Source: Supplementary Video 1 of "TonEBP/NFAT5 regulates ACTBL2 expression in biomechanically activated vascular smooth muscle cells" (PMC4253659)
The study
The authors culture smooth muscle cells freshly isolated from the arteries of human umbilical cords, expose some cultures to cyclic stretch, and use siRNA to lower NFAT5 or ACTBL2. ACTBL2 encodes kappa-actin, a little-studied actin. They examine gene expression, protein location and cell migration.

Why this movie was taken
It is one of two time-lapse movies accompanying the lateral sheet migration assay, in which a silicon wall is removed from the culture well and cells can move into the free space. The pair concerns ACTBL2 silencing. The file has no descriptive caption or label, so it is unsure whether this one shows control cells or ACTBL2 siRNA cells. The frames are a single greyscale panel, apparently transmitted light (phase-contrast-like), with no fluorescent marker. No clock or scale bar is visible; frame interval and scale are not given.

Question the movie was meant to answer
How do individual cells move and change shape over time, and does lowering ACTBL2 make any difference to this?

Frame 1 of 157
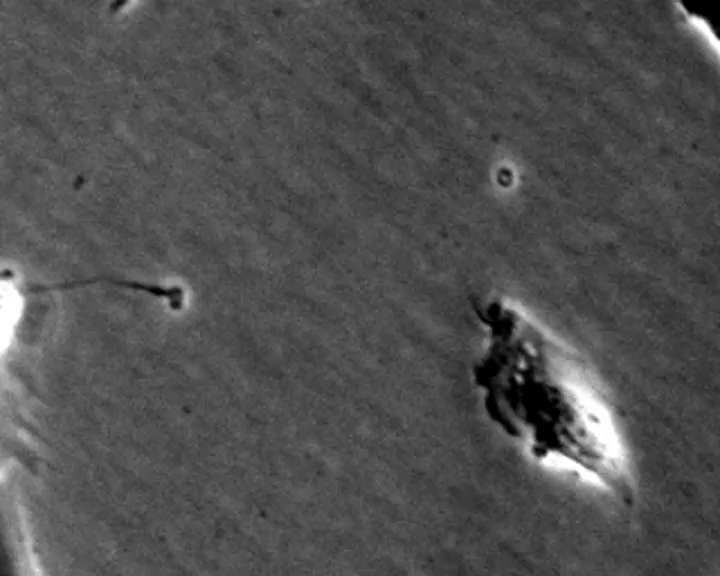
A vascular smooth muscle cell from an umbilical cord artery sits almost alone on open substrate, with parts of neighbouring cells at the borders of the field. In the artery such cells are contractile and held in matrix; in culture they commonly shift toward a motile state. Migration then usually runs as a cycle: actin polymerisation pushes out a lamellipodium, integrin adhesions anchor it, and actomyosin contraction pulls the body forward and detaches the rear. Kappa-actin could contribute to this filament pool, so the assay asks whether cells with less ACTBL2 protrude, change shape or travel differently. Whether this cell is a control or a knockdown is unknown.

The cell is attached but compact, and already asymmetric. One flank is irregular, with dark, phase-dense folds and knobs that are probably membrane ruffles or crowded granules and organelles, while the opposite flank is smooth and tapers to a narrow tip. The bright halo there suggests a thick, incompletely spread body. The ruffled flank may be the future front, but one frame cannot give direction. A neighbour extends a long, thin process ending in a knob, either a slender protrusion or a tether left by retraction. With free space around it, the cell has little contact to restrain its movement.

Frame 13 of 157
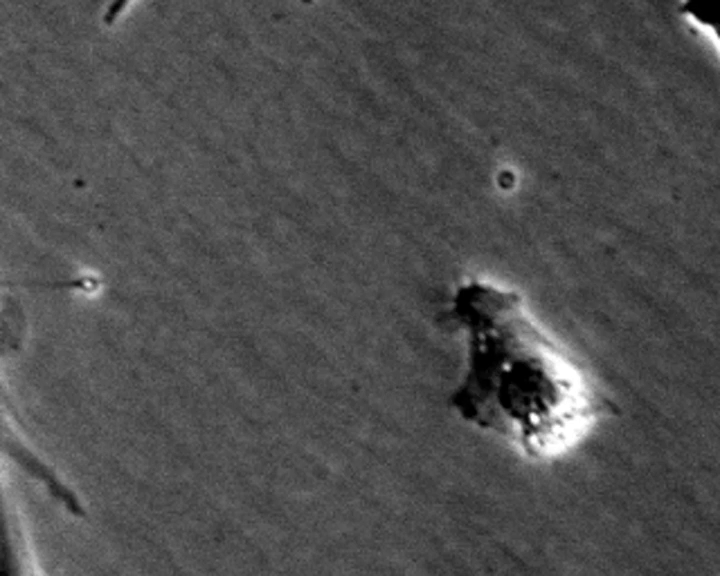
The cell completes a migration step, confirming the ruffled flank as its front. First the front reshapes: the dark folds give way to a thin lamella drawn out to two phase-dense corners, with a smooth inward-curving edge between them. Such an edge usually means actin bundles under tension between two adhesion sites, with ruffling confined to the corners. The tapered tail holds its place through this phase, then lets go abruptly at frame 11. The rear recoils into a blunt, bright, thickened end, and only a short spike remains at its side, probably a retraction fibre still attached. This slow build-up and sudden release fits myosin tension overcoming the rear adhesions. The granule-rich body then shifts forward.

The neighbour's knobbed process shortens mostly by frame 5. Its rounded body then leaves the field over frames 9–11 while the knob almost holds its place, so the process is stretched into a thin thread. That favours an anchored tail over a new protrusion. The two cells do not touch, so the neighbour's exit at the moment of the first cell's recoil is probably coincidence. Another cell below extends a dark-tipped process into open space, so these cells protrude and retract independently.

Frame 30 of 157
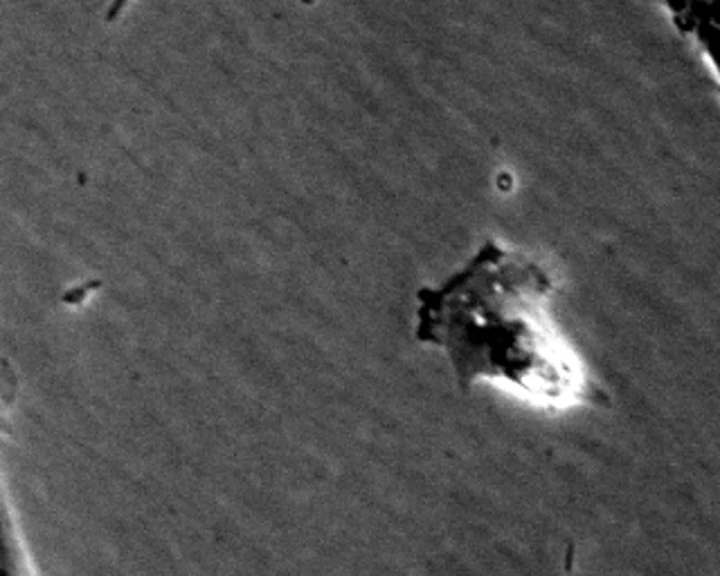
The cell runs a second migration step, again with a slow front and an abrupt rear. First it settles the competition between its two front corners: one keeps ruffling and advances, while the other loses its dark folds and flattens into thin lamella, so the cell elongates behind a single front. Around frame 27 a second protrusion pushes out beside that front as two dark knobs on a thin sheet, and by frame 30 the two areas have joined into a broad fan, probably by actin-driven lamella filling between adhesion sites. Over those last frames the rear flank pulls in, bright and thickened, and the granules move forward, consistent with actomyosin contraction. The tail spike has barely moved, so it probably remains anchored.

The neighbour's tether disappears by frame 19, leaving its knob behind, so this tail probably snapped rather than being fully retracted. The other neighbour's dark-tipped process withdraws quickly between frames 21 and 24, suggesting weak or short-lived adhesion.

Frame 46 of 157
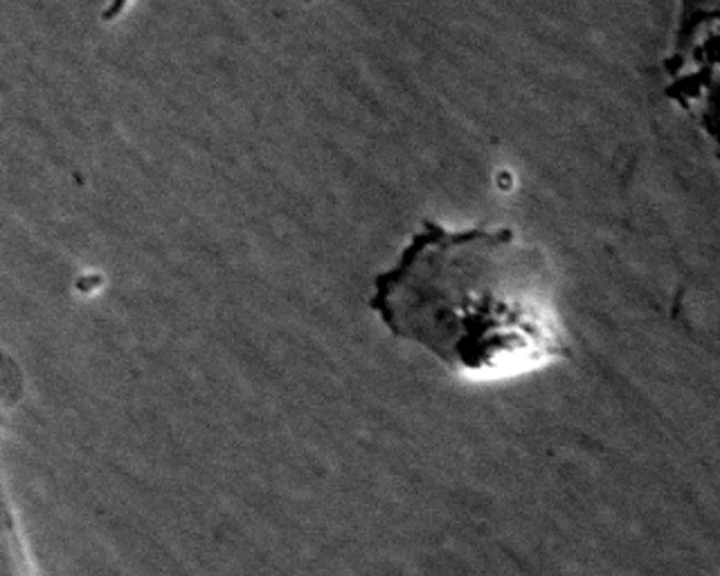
The cell first spreads its front and only then partly releases its tail, in a third slow-front, abrupt-rear step. The fan had not settled by frame 30: by frames 35–38 its edge splits into separate ruffling corners with inward-curved stretches between them, probably held by adhesions under tension. From frame 41 the lamella fills those gaps, and by frame 46 one ruffled rim runs along a broad, outward-curving front. Actin assembly has probably spread along the whole edge.

Bright vesicles join one already near the granules: a second appears behind the front by frame 33 and a third just behind the ruffled edge at frame 37. They end up beside the granules and dim by frame 46. They are probably macropinosomes, which in fibroblasts form from ruffles as phase-bright vesicles and move toward the nucleus (PMC4689489). The body flattens as its halo shrinks until frame 43. At frame 44 the tail spike draws in within a single frame, the rear edge thickens and part of the granule mass is ringed by a bright border, confirming the spike was anchored. A short point still marks that corner at frame 46.

The neighbour ahead of the flank extends a very thin sheet, with dark folds that come and go, probably ruffles. The cells show no clear contact.

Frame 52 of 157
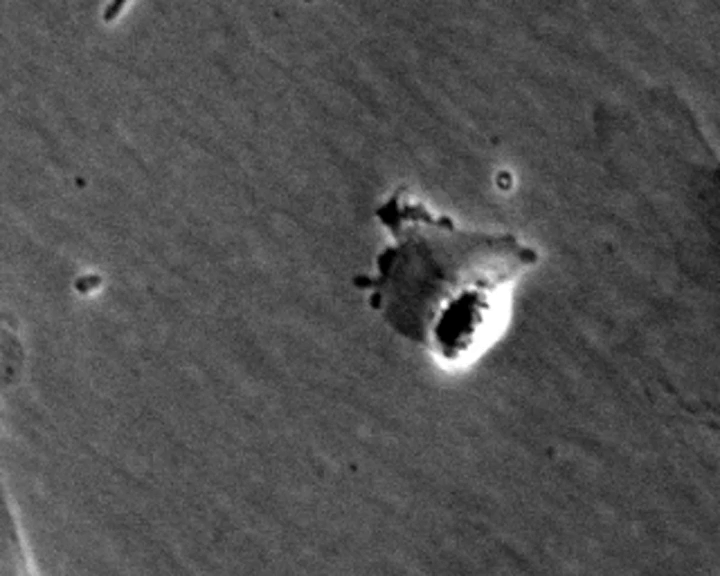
The cell breaks up its single broad front, then recoils from the rear in a fourth slow-front, abrupt-rear step. From frame 47 the continuous ruffled rim condenses into a dark knot at one corner. That corner pushes outward while the rim beside it thins and a second ruffling patch persists on the flank, so actin assembly is probably again confined to separate, competing sites.

The remaining rear corner stays pointed until about frame 50, so some anchorage had survived the earlier partial release. A bright straight ridge sharpens along the rear flank from frame 48, probably membrane thickening under tension. By frame 52 the rear has let go: the body rounds up, its halo broadens, and the scattered granules and vesicles pack into one compact mass. Actomyosin contraction against failed rear adhesions fits this. The small knobs now beyond the front could be ruffles or pressure-driven blebs.

The neighbour ahead of the flank withdraws its granular body from the field, while its thin sheet remains spread.

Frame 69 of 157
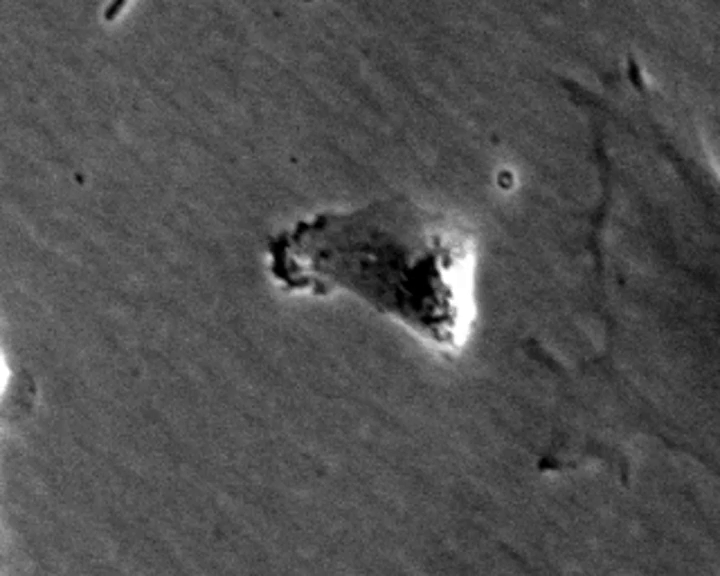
The cell makes a fifth step, resolving its competing fronts into one narrow leading lamella and turning its path by roughly 60 degrees from its previous heading. It first respreads: by frame 55 the packed granules loosen and the small outlying knobs have gone, so they were transient and still could be ruffles or blebs. The two ruffling patches merge by frame 61, and from frame 63 only the merged tip advances, briefly bearing fine spikes that may be filopodia. Its sides draw inward and lose ruffles, probably because actin assembly concentrates at the tip while cortical tension holds the flanks.

The rear hardly moves, so the cell elongates. One rear corner thins to a spike and lets go only between frames 66 and 69, leaving a straight, bright edge; the other corner still holds. The release is therefore partial, without the rounding seen at frame 52.

The neighbour behind this rear spreads its ruffle-edged sheet toward the cell, mostly by frame 58, without visible contact. Because the cell was turning before any touch, contact repulsion is an unlikely cause.

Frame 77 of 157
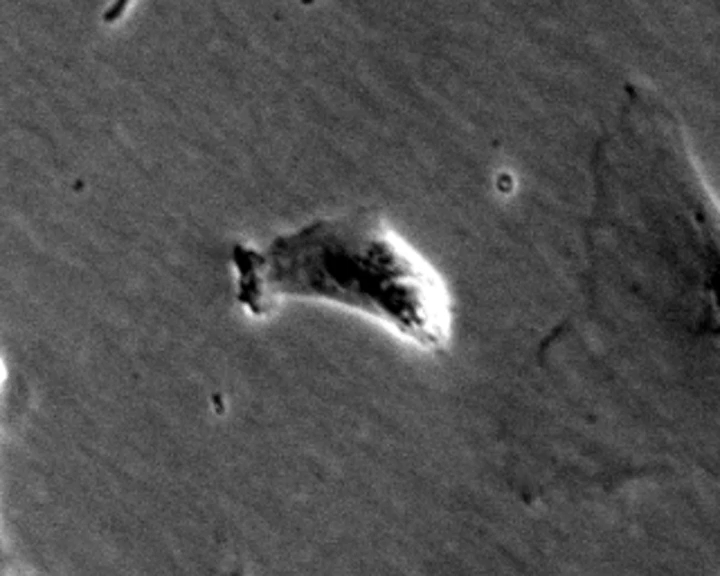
The cell completes its fifth step: the narrow front keeps its heading, and the rear then releases in a second, abrupt stage. Ruffling withdraws from the flanks and concentrates at the tip, which advances slowly and by frame 74 has become a short crosswise bar of dark folds, still there at frame 77. Actin assembly is probably confined to this small zone. The inner flank tightens into a smooth inward curve, consistent with a cortical cable under tension between front and rear.

Through frame 76 the rear barely moves while its granules loosen and spread forward, so the cell stretches. By frame 77 one rear corner has let go, swinging the edge oblique, bright and thick, and the granules pack together; the opposite corner remains a pivot. Actomyosin pulling against unequally strong adhesions would explain this one-sided release.

The neighbour behind the rear brings its granular body into view behind its thin sheet, whose edge ruffles keep shifting without much net advance. The gap between the cells widens, still without visible contact.

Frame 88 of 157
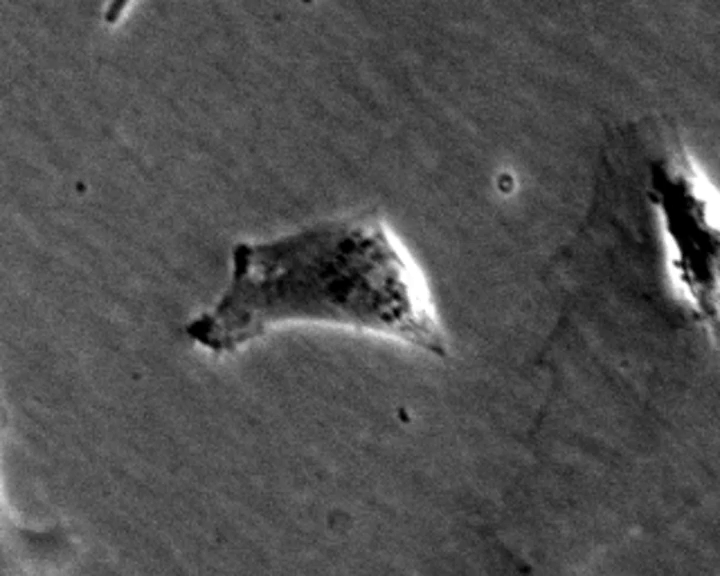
The cell begins a sixth step by reloading: it respreads between two held rear corners and lets its front corners compete again. The crosswise bar at the tip widens through frames 79–83 into a broad leading edge with a ruffling corner at each end, so actin assembly did not stay in one small zone. From frame 84 the corner nearer the curved flank wins, pushing out a dark-tipped lamella while the other stalls, and the heading bends toward that side.

At the rear, both corners stay put as the edge between them straightens, its halo narrows and one corner is drawn into a spike. The body flattens and its granules spread forward. Anchored corners under rising tension would explain this; no release has occurred yet.

The neighbour behind makes its own abrupt move: between frames 86 and 88 its body, thick and bright, shifts forward into view over its sheet, probably after its rear, outside the field, let go. This pattern is therefore perhaps not unique to one cell. The two cells still show no contact.

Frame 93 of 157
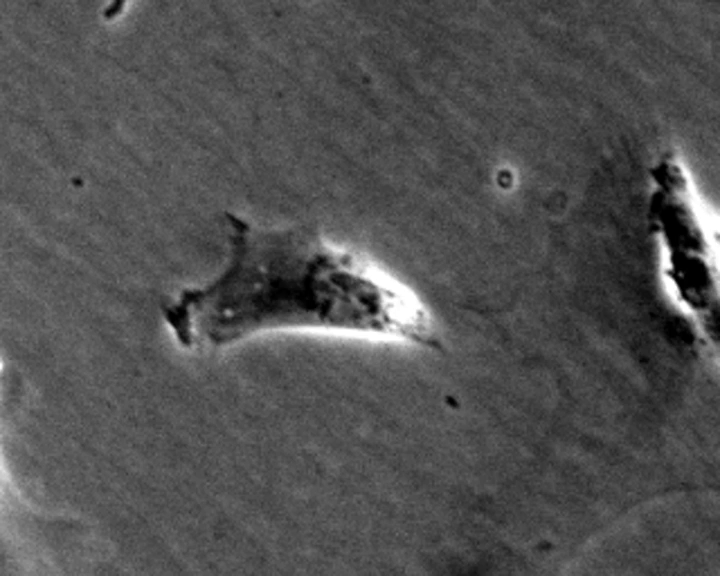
The cell completes its sixth step with another one-sided rear release, and both front corners remain active. Through frame 92 the rear edge stays straight and bright between its two anchored corners. By frame 93 the corner away from the curved flank has let go, and the edge has recoiled into a bright, thickened bulge with the granules gathered ahead of it. The other corner keeps its spike and again acts as the pivot, so its adhesions are probably stronger or under less load. The curved flank flattens and brightens at the same moment, as expected if the released tension redistributes through the cortex.

At the front, the leading corner advances modestly, its dark knob spreading into a short ruffled bar. The corner I called stalled sprouts two prongs at frame 89, weakens, then forms a spike at frame 93, so the competition was not settled. The inward curve between the corners deepens.

The neighbour's body narrows but barely advances, while its thin sheet creeps forward. By frame 93 a faint ruffle line of that sheet lies close to the first cell's rear spike, though contact is not resolved.

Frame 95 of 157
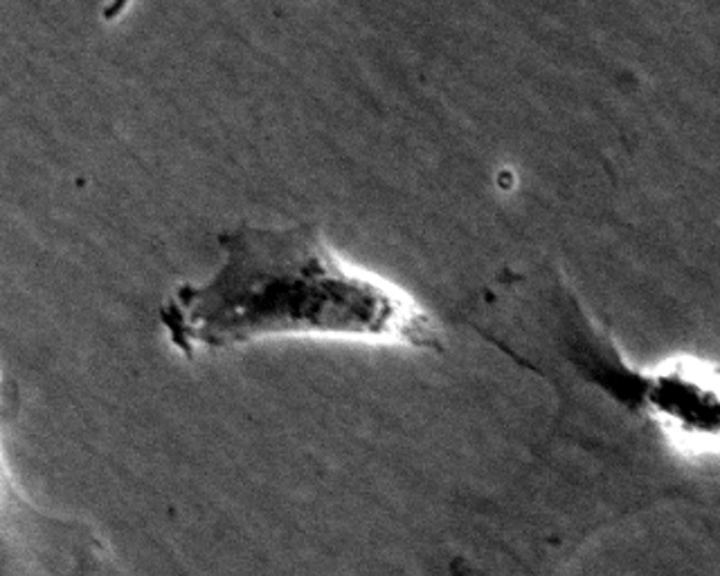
The neighbour behind the cell makes the main move: its body contracts abruptly after one side of its wide sheet loses its hold. The sheet and long granular body change little through frame 94. By frame 95 the body has swung toward the other side and become thick and bright, and the sheet has narrowed to a fan joined to it by a dark neck. A straight, bright edge marks the freed side, probably cortex pulled taut by myosin. The fan's leading part stays spread near the first cell's rear, with fresh ruffles, so its front adhesions seem to have held. Such a short gap makes contact possible but unresolved; a contact-triggered collapse would be expected to withdraw that nearest edge first. Early mitotic rounding remains possible.

The first cell respreads after its release. Its granules loosen forward and the rear bulge flattens, while its pivot spike holds. The leading bar splits into several ruffles, and the competing corner loses its spike.

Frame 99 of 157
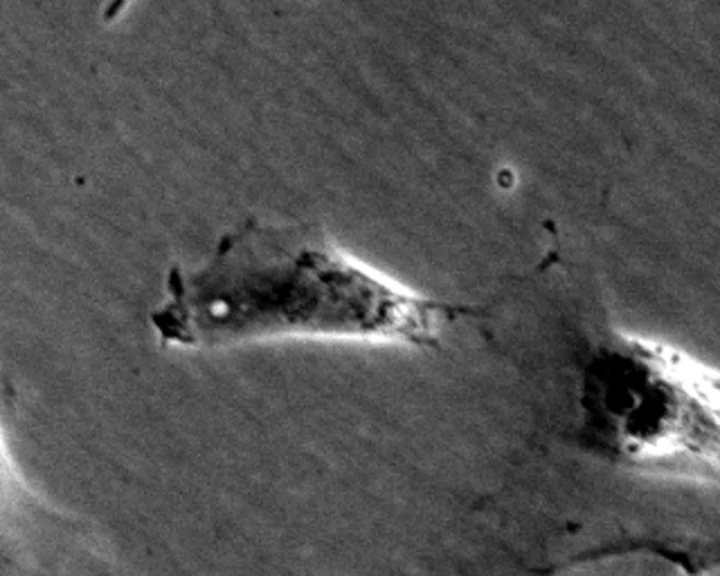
The neighbour completes its step by respreading, so early mitotic rounding now looks unlikely. Its contracted body moves forward over the sheet and flattens as its halo thins, and the dark neck broadens into a wide, granule-rich front, as expected once tension falls after a rear release.

The two cells probably now touch. At frame 97 a dark strand bridges the first cell's rear corner and the neighbour's sheet; it forks by frame 98 and fades to a thin thread by frame 99. It could be a ruffle folding at the contact or a retraction fibre. The neighbour's ruffles meanwhile shift to a corner away from the bridge, which may reflect local contact inhibition, although they also shifted before any contact. Neither cell visibly recoils.

The first cell stays nearly in place, its pivot spike still attached. Its leading ruffles condense into a knob, while the competing corner keeps ruffling. Just behind the knob, a bright vesicle swells and drifts inward, probably a macropinosome captured by folding ruffles.

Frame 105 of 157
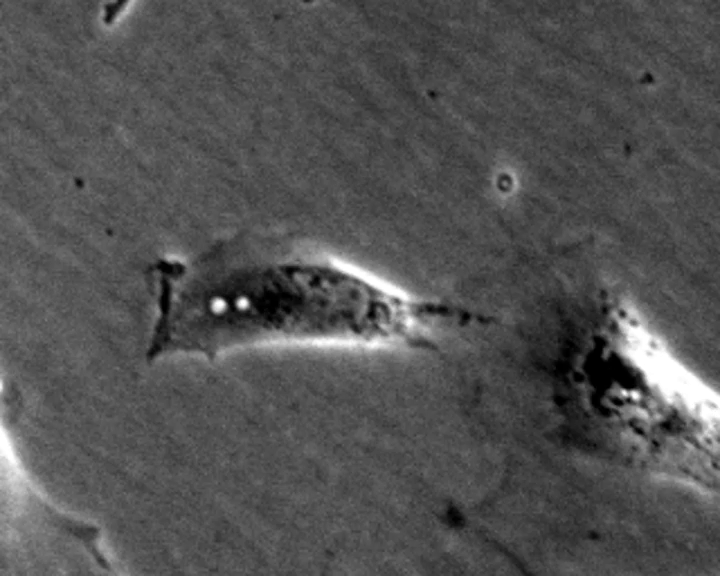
The two cells stay in probable contact while the neighbour ruffles mostly away from it. By frame 100 its sheet edge curves inward beside the bridge, ending at a ruffling far corner; by frame 102 its opposite ruffles have faded to a thin arc. This pattern strengthens the case for local contact inhibition, but adhesion-held tension would also shape such arcs. The far corner advances slowly and the inward curve fills forward, so the sheet is not collapsing. The neighbour's body keeps flattening: its dense granules loosen and one flank loses its halo while the other stays thick and bright.

The first cell makes little net advance. Its rear spike holds, with the strand now beaded. Its leading ruffles rearrange from a knob into a straight crosswise bar, while the outer ruffle patch fades. A second bright vesicle appears behind the front at frame 102, as the first moves inward and appears smaller. Serial capture from folding ruffles supports macropinocytosis: continued actin activity is taking in fluid without moving the cell.

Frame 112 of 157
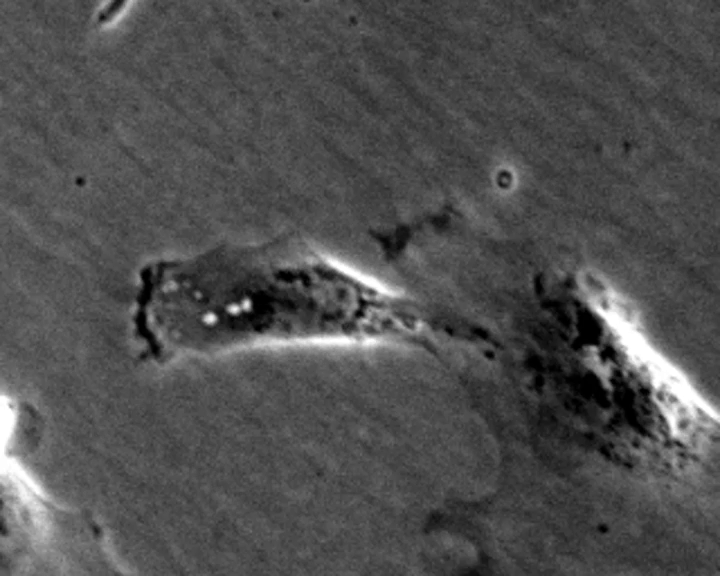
The neighbour rebuilds its second front, so its sheet now advances on both sides of the first cell's tail. The thin arc left by its faded ruffles sharpens by frame 109 and gathers by frame 112 into a dark ruffle beside the first cell's bright flank. I earlier favoured ruffling away from contact; any inhibition now seems confined to the bridge itself, because actin remains active close to the other cell. The opposite corner keeps reshaping its ruffles, with an inward-curved edge between. The neighbour's granules disperse forward as its body flattens, but its straight flank stays bright and thick, probably under tension.

The first cell advances its crosswise ruffled bar slowly while its tail remains attached. Granules extend into the tail as the cell lengthens, consistent with stretch before another release. Several small vesicles appear behind the bar by frame 109; one bright vesicle then joins the older pair, strengthening the case for continuing macropinocytosis.

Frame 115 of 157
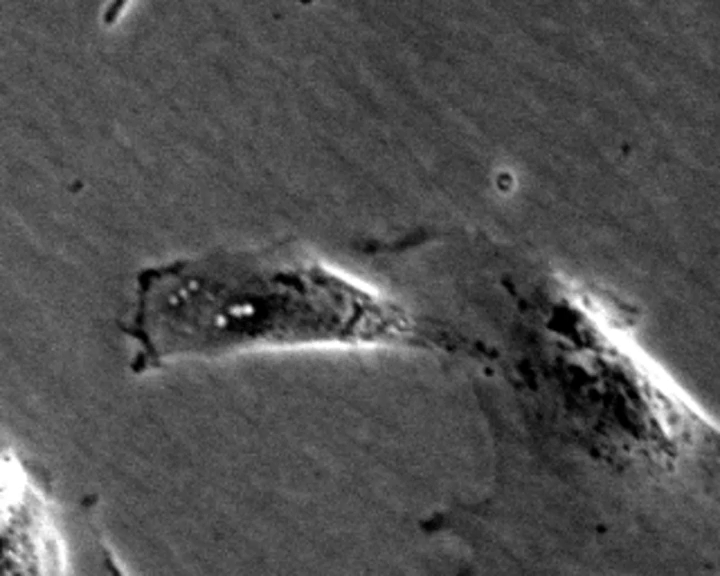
The first cell stops advancing evenly and again splits its front into competing corners. The crosswise bar breaks into separate ruffles at frame 113, then thins to an inward-curved edge between two dark corners, with small spikes near one by frame 115. Actin assembly has probably returned to the corners, leaving the middle under tension between adhesions. Several small vesicles brighten behind this front as the older three cluster closer together, as expected if macropinosomes keep forming and moving inward. The tail holds, so the next release is still pending.

The neighbour pushes its ruffled edge farther along the first cell's flank without visible recoil, and its other corner condenses into a knob. Its granules keep spreading forward, while a small protrusion, a ruffle or bleb, appears outside its bright, taut flank.

A third cell at the field border abruptly withdraws a thick, rounded lobe between frames 113 and 114. A sudden adhesion release is likely, supporting a behaviour shared among these cells.

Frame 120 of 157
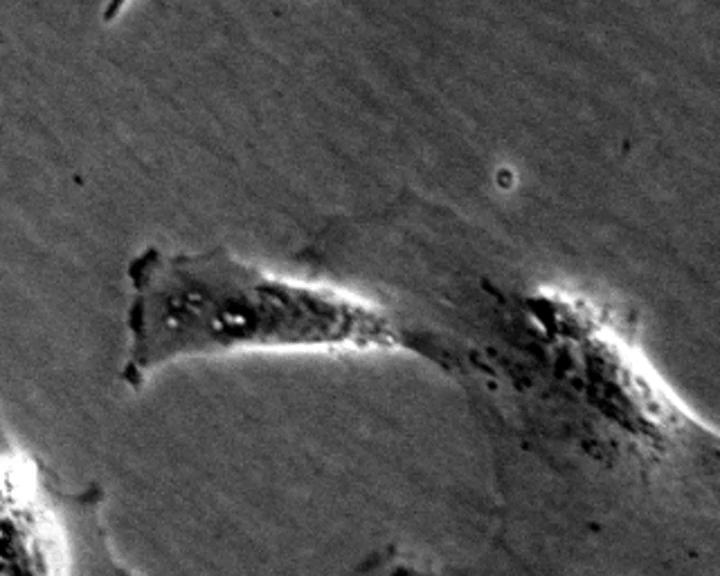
The first cell rebuilds its front, then abruptly pulls in the flank beside its neighbour, a partial release that leaves the tail attached. Ruffling returns between the competing corners from frame 116, and by frame 119 dark folds line most of the front edge, so actin assembly has probably restarted in the middle. By frame 120 the folds separate again into patches, with little net advance. The short bright ridge on the flank stays unchanged through frame 119, then lengthens, shifts forward and tilts inward within one frame as the body narrows and its granules pack together. Actomyosin tension overcoming local flank adhesions would explain this. Another small vesicle appears behind the front at frame 118.

The neighbour's dark ruffle beside this flank fades before the recoil, while its thin sheet stays spread there, so contact-triggered collapse is not evident. Its far corner moves farther out, and its bright, taut flank becomes curved.

The third cell keeps its thin, ruffle-tipped sheet corner nearly in place on free substrate. That corner was already spread before the cell's recoil, so its front adhesions probably survived the release.

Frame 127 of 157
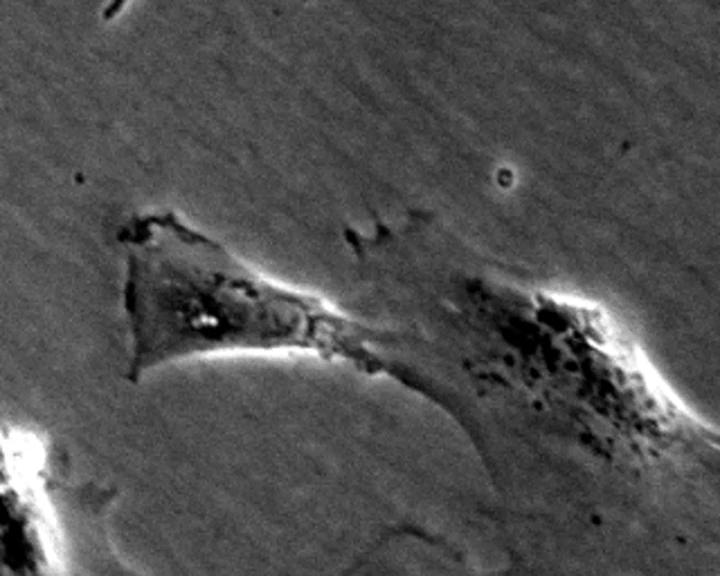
The first cell turns its front toward one corner as its rear empties into a thinner tail, again loading before any release. The corner nearer the neighbour's flank wins: its ruffles spread along the side and push outward, while the opposite corner shrinks to a point by frame 125. The edge between them thins to a nearly straight line, so the cell becomes a wedge, probably with actin assembly concentrated at the winning corner and tension held by the other. The macropinosomes gather closer to the granule mass and some small ones disappear, as expected if they move inward and shrink or fuse.

The tail still holds. Folded, rounded outlines at its base from frame 122 are probably slack membrane or vacuoles left as the body thins there.

The neighbour's inward-curved edge fills forward and darkens, forming a continuous line with this tail. Its ruffle beside the first cell returns at frame 122, condenses, then shifts back and splits, either folding rearward or withdrawing locally. The far corner broadens into a rounded, thinly ruffled edge.

